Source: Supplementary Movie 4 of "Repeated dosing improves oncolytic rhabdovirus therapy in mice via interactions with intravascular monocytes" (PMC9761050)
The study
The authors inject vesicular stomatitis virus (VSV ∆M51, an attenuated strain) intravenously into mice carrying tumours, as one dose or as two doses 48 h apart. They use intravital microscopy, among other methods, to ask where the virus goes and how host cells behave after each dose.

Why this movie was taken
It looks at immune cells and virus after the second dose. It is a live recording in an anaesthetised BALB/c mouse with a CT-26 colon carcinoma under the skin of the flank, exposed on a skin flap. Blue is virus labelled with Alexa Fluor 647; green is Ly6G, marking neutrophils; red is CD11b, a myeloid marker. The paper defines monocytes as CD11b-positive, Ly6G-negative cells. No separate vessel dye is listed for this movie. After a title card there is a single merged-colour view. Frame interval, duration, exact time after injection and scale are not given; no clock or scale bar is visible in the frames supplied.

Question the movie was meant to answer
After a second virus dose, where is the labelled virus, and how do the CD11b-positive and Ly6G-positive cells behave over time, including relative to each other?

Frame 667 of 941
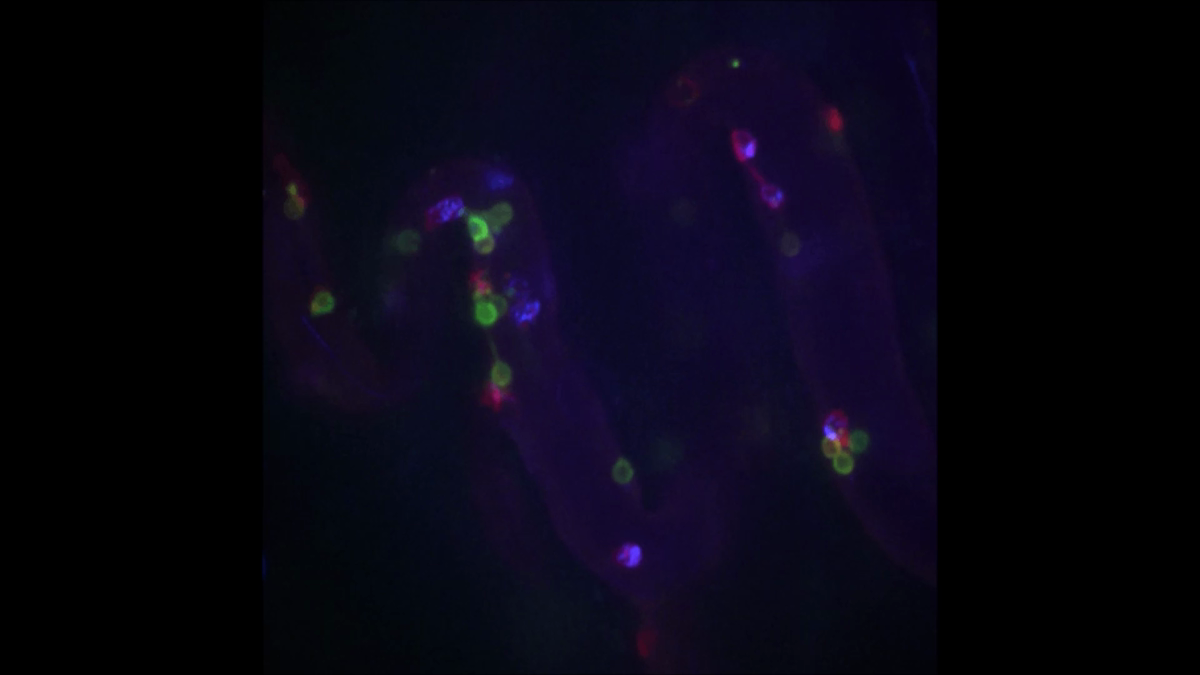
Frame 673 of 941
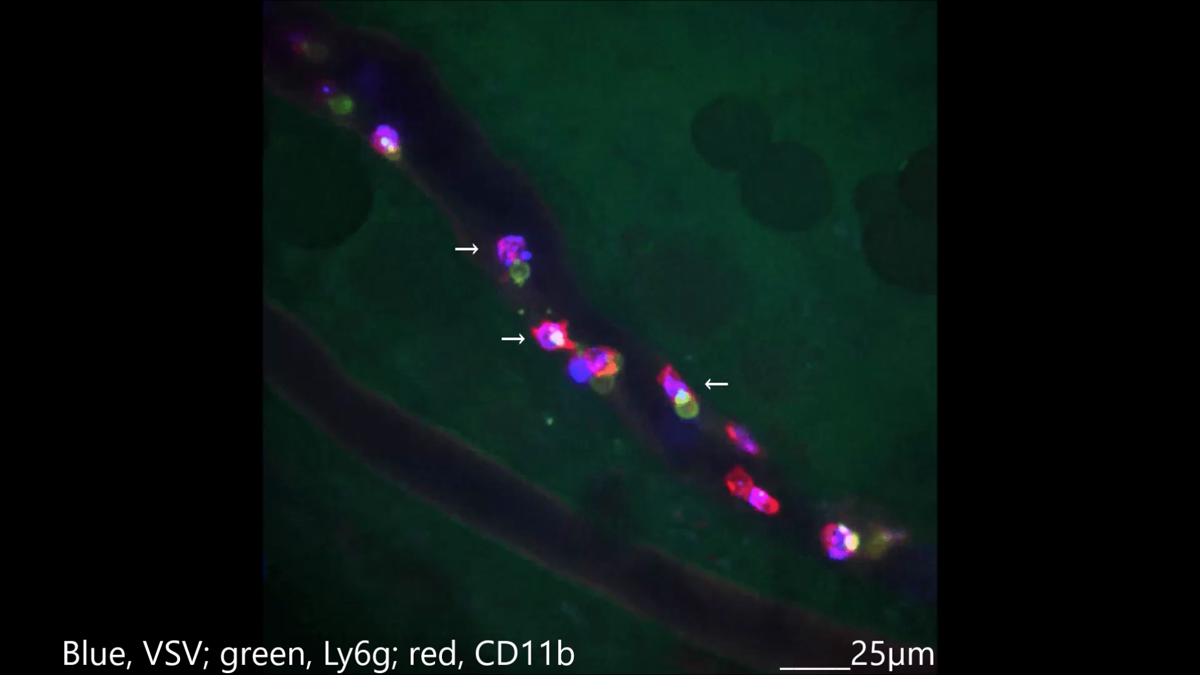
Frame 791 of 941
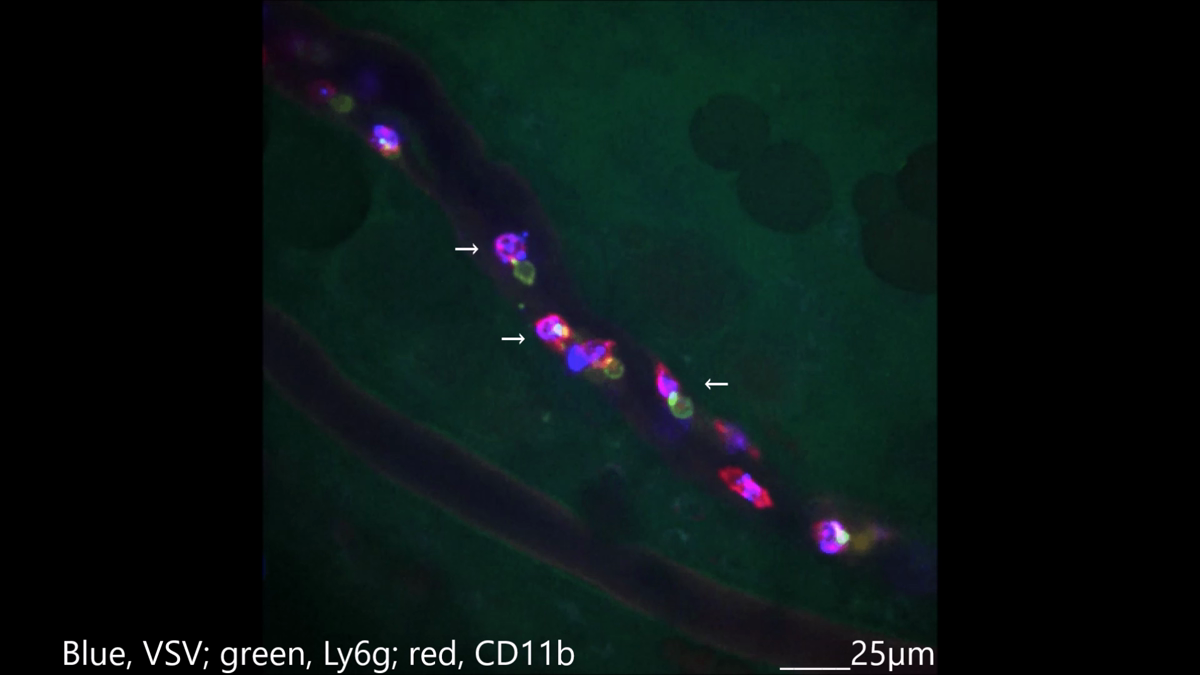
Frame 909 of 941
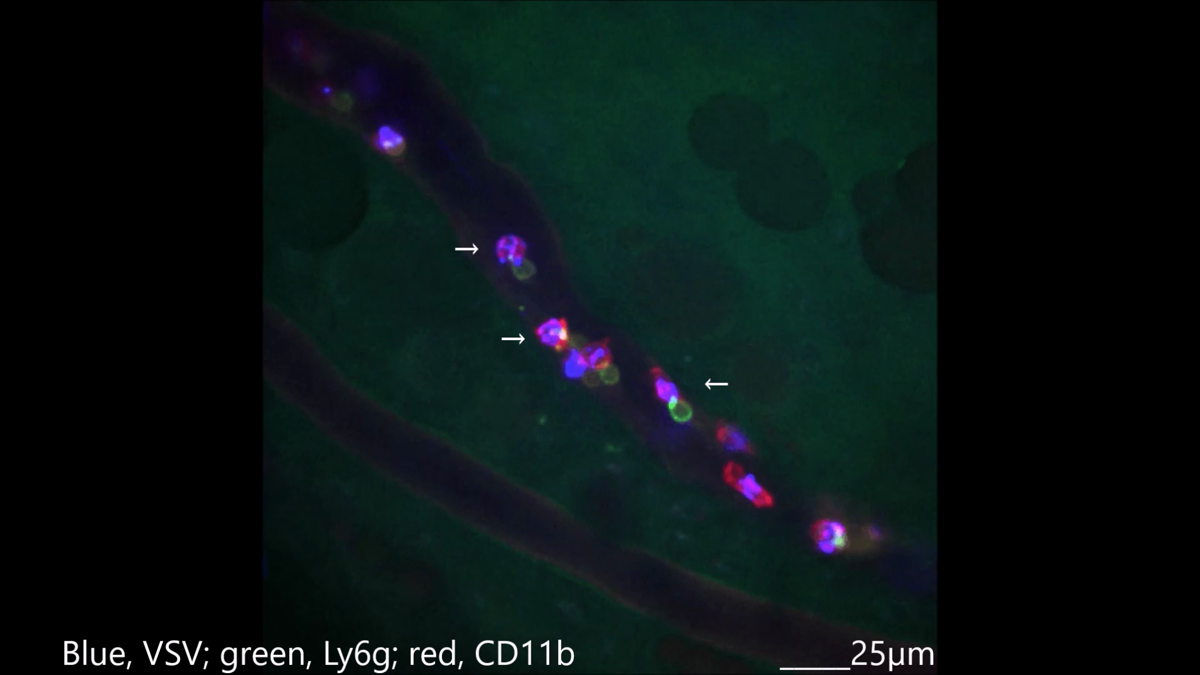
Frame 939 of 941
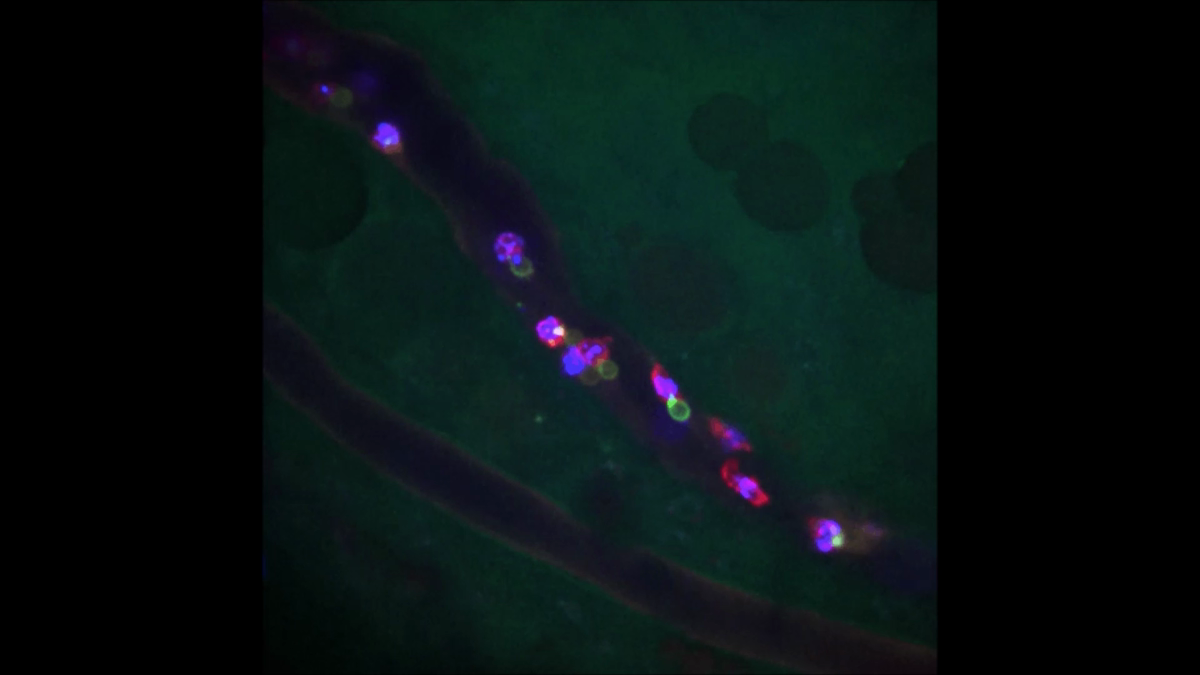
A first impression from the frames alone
A smooth, cell-sized body carries virus label but almost no CD11b or Ly6G. Frames: beside the mottled CD11b-positive cell sits a rounded body evenly filled with VSV label. It has no clear CD11b rim and no Ly6G ring, and it keeps its place to the end. The other virus-bearing cells are patchy and CD11b-rimmed, so this one does not fit the two-cell scheme of monocyte plus neutrophil. Inference: it could be a platelet clump, a lymphocyte or other CD11b-negative leukocyte, an endothelial cell bulging inward, a dying cell that took up label, or a phagocyte that has lost surface CD11b. If it is a different cell type, another carrier of virus is being held in the cluster.

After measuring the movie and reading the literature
A virus-filled body without the monocyte marker
In one tumour vessel, one body about 8 µm wide (1 of 7 virus-bearing objects measured) is full of labelled virus but has no detectable monocyte or neutrophil rim; whether it is a trapped clump of virus, a different cell, or part of the neighbouring monocyte cannot be settled from this movie.

What this body is cannot be tested here: there is one plane, and no nuclear dye or marker beyond CD11b and Ly6G. What can be tested is whether it is there and whether it lacks those markers.

It is there. Beside a mottled CD11b-positive cell, in a chain of virus-loaded cells along a tumour vessel, sits one intensely virus-labelled body about 8 µm across. It keeps its place from the first to the last frame of the field. Of seven virus-bearing objects measured, it is the only one without a CD11b rim: red at its free edge was 67 over 88 distinct frames, against 127 to 221 in the six others. Virus signal alone gives red of about 50 to 67 in this display, so a little CD11b is possible. There is no Ly6G ring.

Several results limit this. 'Smooth' cannot be upheld, because blue is close to the display ceiling. A magenta bridge to the neighbour is seen early, and purple patches appear inside the body at times. A clear gap from the neighbour is present in 81% of frames, so it is absent in 19%. Its separateness is likely, not proved.

My leading reading, at about 42%, is a clump of labelled virus, perhaps with platelets or antibody, caught on the monocyte. In Movie 2, after a second dose, rimless CD11b-negative blue bodies drift past; 22 of 23 detections have background red at the edge, and the other touches a CD11b-positive cell. The same first author described second-dose adenovirus circulating as clumps, often with platelets (PMC9313019). Against it, none of the 23 is as large as this body, most are less than half its area, none was seen captured, and the published clumps are only 1-2 µm.

A separate cell with little CD11b is about 30%. The paper counts some 30% of second-dose virus-bound cells as endothelium, although endothelial binding in Movie 1 is small spots. A virus-filled part of the neighbouring monocyte is about 25%.

The source figures and movies that I opened do not describe this body; nor do the passages read or the supplementary legends. What remains new is one held body of unknown identity. If it is a clump, counts of 'virus-bound cells' might include such clumps; that is a suggestion, not a finding. A z-stack, platelet and endothelial markers, a nuclear dye and a dye-only control would decide.

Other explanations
(1) A separate CD11b-low, Ly6G-negative cell (endothelial cell, lymphocyte, dying cell, or phagocyte that lost CD11b) carrying virus: about 30%. For: cell-like size, long residence, changing outline, blue gap from the neighbour in 81% of frames; the paper scores about 30% of second-dose virus-bound cells as endothelium (Fig. 2i). Against: no nucleus or rim visible; endothelial binding in Movie 1 is small spots; CD8 capture in blood under 1% (Supp. Fig. 2a). Other lymphocytes were not reported for capture. No identity marker.

(2) A virus-rich lobe or large phagocytic compartment of the neighbouring monocyte, its rim out of plane: about 25%. For: early magenta bridge, purple patches, no clear gap in 19% of frames, single plane. Against: the neighbour's CD11b outline often closes beside it, and no rim appears on the free side in the frame-by-frame medians despite shape changes.

(3) Display artefact only, red lost under saturated blue: about 3%. Against: equally saturated cells keep rim red of 127-221.

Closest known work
Nearest, opened by keyword passages: PMC9313019, same first author. AF647-labelled oncolytic adenovirus in mouse liver: a second dose circulated as ~1-2 µm aggregates for over 30 min, often with platelets; antibody opsonisation suggested. Same: intravital imaging, AF647 label, second-dose clumps. Differs: adenovirus, liver, smaller bodies, 72 h or 14 day interval, no body described as held on a tumour monocyte in the passages read. What is left as new: one ~8 µm CD11b-negative VSV body kept against a monocyte in a tumour vessel, n = 1, identity unknown. PMC9761050 (opened, source): monocyte capture; no such body described. PMC7570176 (opened by passages): VSV and neutrophils by flow cytometry, no intravital body in those passages. PMC5774891 and PMC6428728 (title and abstract opening only, not opened): CD169+ cells and VSV.

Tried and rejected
Clipped blue hiding CD11b: rejected as sole cause, since equally bright cells keep strong red. Frozen or repeated display: field 2 is still for its first few stored frames and then repeats about every third, but the body persists and changes shape over 88 distinct frames. Second example in field 1: that blue body is mottled with some CD11b early, so not a match. Long-lived free body in Movie 2 part 3: the round one at frame 901 is absent at 891 and 911. A Movie 2 body as large as this one: none of 23 detections. Searches for VSV with platelets or B cells in blood gave no closer case.

